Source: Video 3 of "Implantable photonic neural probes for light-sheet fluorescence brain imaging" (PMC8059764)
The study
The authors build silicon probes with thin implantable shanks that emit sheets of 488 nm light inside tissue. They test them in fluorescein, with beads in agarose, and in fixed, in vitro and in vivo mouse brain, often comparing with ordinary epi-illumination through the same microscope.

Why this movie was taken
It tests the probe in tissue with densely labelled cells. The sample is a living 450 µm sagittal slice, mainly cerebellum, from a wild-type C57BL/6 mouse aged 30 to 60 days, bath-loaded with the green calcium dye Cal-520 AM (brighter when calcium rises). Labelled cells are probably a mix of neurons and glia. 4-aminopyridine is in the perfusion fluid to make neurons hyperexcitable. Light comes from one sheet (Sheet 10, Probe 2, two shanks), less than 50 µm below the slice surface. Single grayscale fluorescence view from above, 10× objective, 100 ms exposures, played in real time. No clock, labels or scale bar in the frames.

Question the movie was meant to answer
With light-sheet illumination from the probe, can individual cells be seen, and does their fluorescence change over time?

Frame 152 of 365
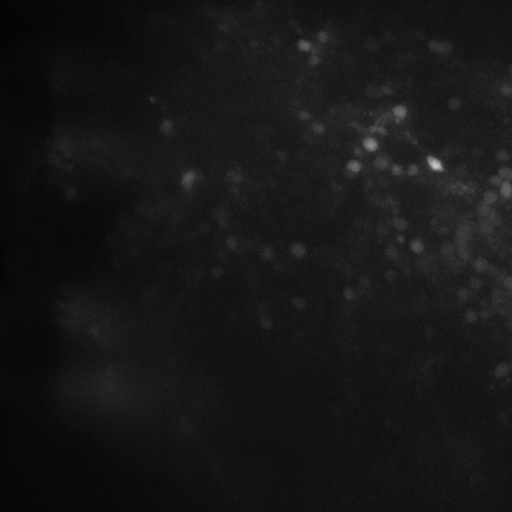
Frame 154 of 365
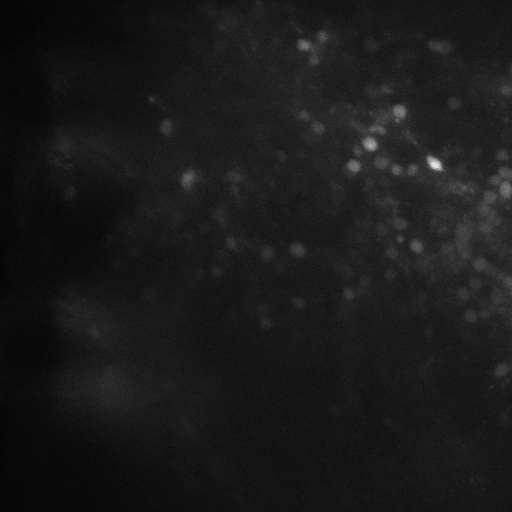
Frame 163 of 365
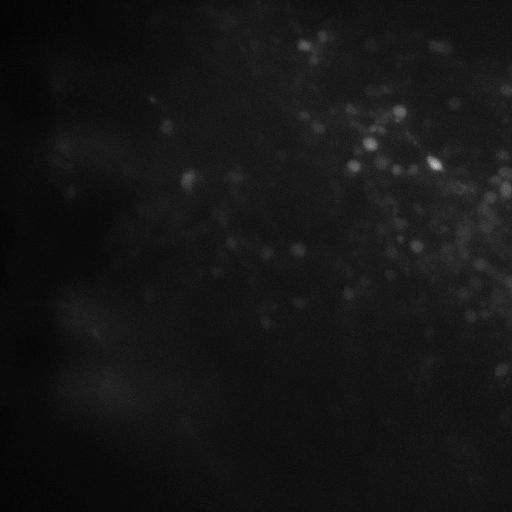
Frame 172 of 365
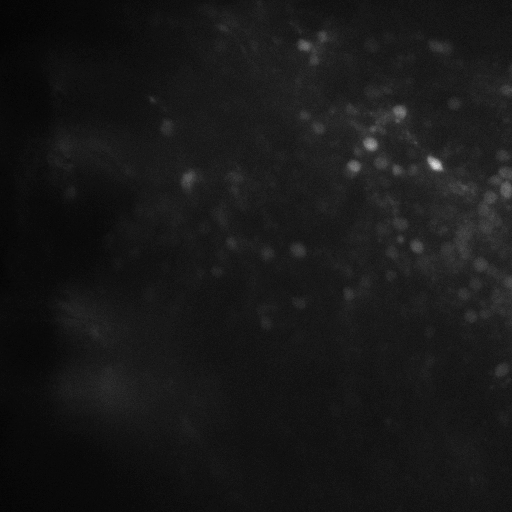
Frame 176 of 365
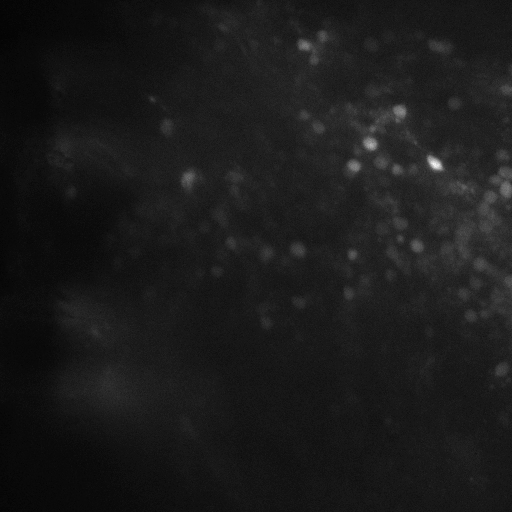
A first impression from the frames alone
Two distant profiles repeatedly rise within about 0.1-0.2 s of each other. Seen: joint rises near 15 s, again about 1-2 s later, near 31.4 s, and again before frame 348, with seven coincidences counted over the movie and a recurrence in the companion movie. Cells between them mostly stay quiet, so neither a passing wave nor shared flicker explains it. Inference: a common axonal input, a long-range inhibitory or electrically coupled pair, or two parts of one extensive neuron. The distance makes it more surprising than the nearby pairs.

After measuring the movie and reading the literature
Distant spots in cerebellar slice flash together
In one living mouse cerebellar slice, two spots about 90 micrometres apart brightened together within about 0.1 s in 13 of 14 events across two recordings under different lighting, possibly because both belong to, or are driven by, the same nerve fibre, which was not tested.

The cause of this synchrony was not and cannot be tested here: there is no dye fill, no blocker and only one slice. What can be tested is the synchrony itself, and it holds.

Living cerebellar tissue in 4-aminopyridine flickers with calcium events. The first reader claimed that two distant profiles rise together. I searched for places rising in all four windows named; the strongest two, P1 and H1, lie about 88 µm apart. P1 is matched at H1 within one frame in 10 of 11 events; time-shifted traces match at most 4. Because those windows chose the sites, I removed them: the correlation outside them is still 0.79 against a shift maximum of 0.25. Tissue on the line between stays flat. Lag is zero at 0.1 s resolution.

Under epi-illumination, in the same slice, the pair shares 3 of 3 events. A fourth, at frame 4, proved to be the lamp turning on and is discarded. In all, 13 of 14 P1 events are matched. Other flashing sites leave no copies at the same displacement, so a reflection is unlikely.

Two more patches belong: P2 in 10 of 11 events and H2 in 6 of 11 at threshold, rising more slowly; both join 3 of 3 in epi. The pair is not unique: 5 of 6283 distant site pairs and 18 of 1905 nearer ones exceed 0.5 in both movies.

What links them is inference. Fast, lag-free rises argue against glial waves. Swellings of one axon, perhaps mossy-fibre rosettes, would fit; local unipolar brush cells have such axons and burst in slices. Rosettes sit 20-80 µm apart, but the 88 µm gap needs an intermediate site, and the best candidate, M1, fails in epi. Frame 230 lit only the top, frame 29 only the bottom, and frame 241 mostly the bottom. So a common fibre driving separate cells is almost as likely. Electrically coupled Golgi cells remain possible.

Some neighbours join only certain events, (283,200) in four and (322,206) in two of the main movie. They might be granule cells recruited differently, but they were chosen after the fact.

The paper plots single cells in Figs 8, 13 and 14 and reports no pair analysis; Fig 8b appears to have no region at the four sites. The result is real, repeated and unreported, but synchrony along one axon or among its targets is expected biology. Next: fill one site with dye, then block glutamate receptors; rosettes of a still-firing axon would stay synchronous, while postsynaptic cells would fall silent.

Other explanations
One common presynaptic fibre driving separate cells (about 0.35): fits the one-ended events, slower H2 and part-time partners; against, near one-to-one matching and covarying amplitude. Nearly as likely as the best guess.
Gap-junction-coupled Golgi cells (about 0.1): coupling exists, is variable and falls with distance (PMC4893164); 13 of 14 matches at 88 µm would be strong. Needs a blocker; cannot be excluded.
Glia (about 0.05): rise within 0.1-0.2 s and zero lag argue against a spreading wave; not tested directly.
Reflection (<0.02): 14 displaced tests from ten other flashing sites gave r -0.09 to 0.13; same positions in epi.
Flicker, lamp turn-on or compression (<0.02): real in these files (gain SD 4.8%; epi frame 4) but the pair survives local annulus, shift null and removal of early frames.
Chance (<0.01): shift maximum 4 against 10; held-out r=0.79; 3 of 3 in epi.
The remainder is unassigned.

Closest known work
Nearest: PMC4612437 (passages opened). UBCs in fresh mouse cerebellar slices burst spontaneously and drive granule cells and UBCs through mossy-fibre-like axons. Same: intrinsic bursts spread by one axon. Differs: electrophysiology, no imaging of separated sites, no 4-AP.
PMC4676200 (passages opened): rosette size and spacing in rat; anatomy only.
PMC3995049 (passages opened): calcium imaging of many granule cells in slices; stimulated mossy fibres, Fura-2, not spontaneous repeated distant sites in the passages read.
PMC4893164 (passages opened): Golgi coupling falls with distance; paired recording.
PMC8059764: source; no synchrony analysis found.
Left as new: only this example, four sites in one slice repeating across two illumination modes. Searches returned many hippocampal mossy-fibre papers and the last two were refused for quota, so absence in print is weak evidence.

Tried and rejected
Epi frame 4 as an event: rejected as lamp turn-on; my earlier 4 of 4 became 3 of 3, and r 0.81 became 0.74. It also removes the only epi event of (283,200).
(416,208)-(248,102) as a second distant pair: (248,102) has no epi event after frame 10, though its smoothed correlation stays at 0.65; unresolved.
Chain (194,8)-(254,44)-(282,78), firing at 64, 194 and 248: I first took it for the edge profile. In epi it has one near-joint event (90/91); raw r=0.14, below the shift maximum 0.21, but 0.6 in the smoothed test. Mixed.
A strict event list missed the pair because the events are small.
A fixed four-site core firing every time: rejected, H2 reaches threshold in 6 of 11.
M1 as an intermediate rosette: not supported in epi.
Strict single compartment: weakened by frames 29, 230 and 241.
The first ghost test did not run because the script of a check stopped on an error; it was rerun in a check.

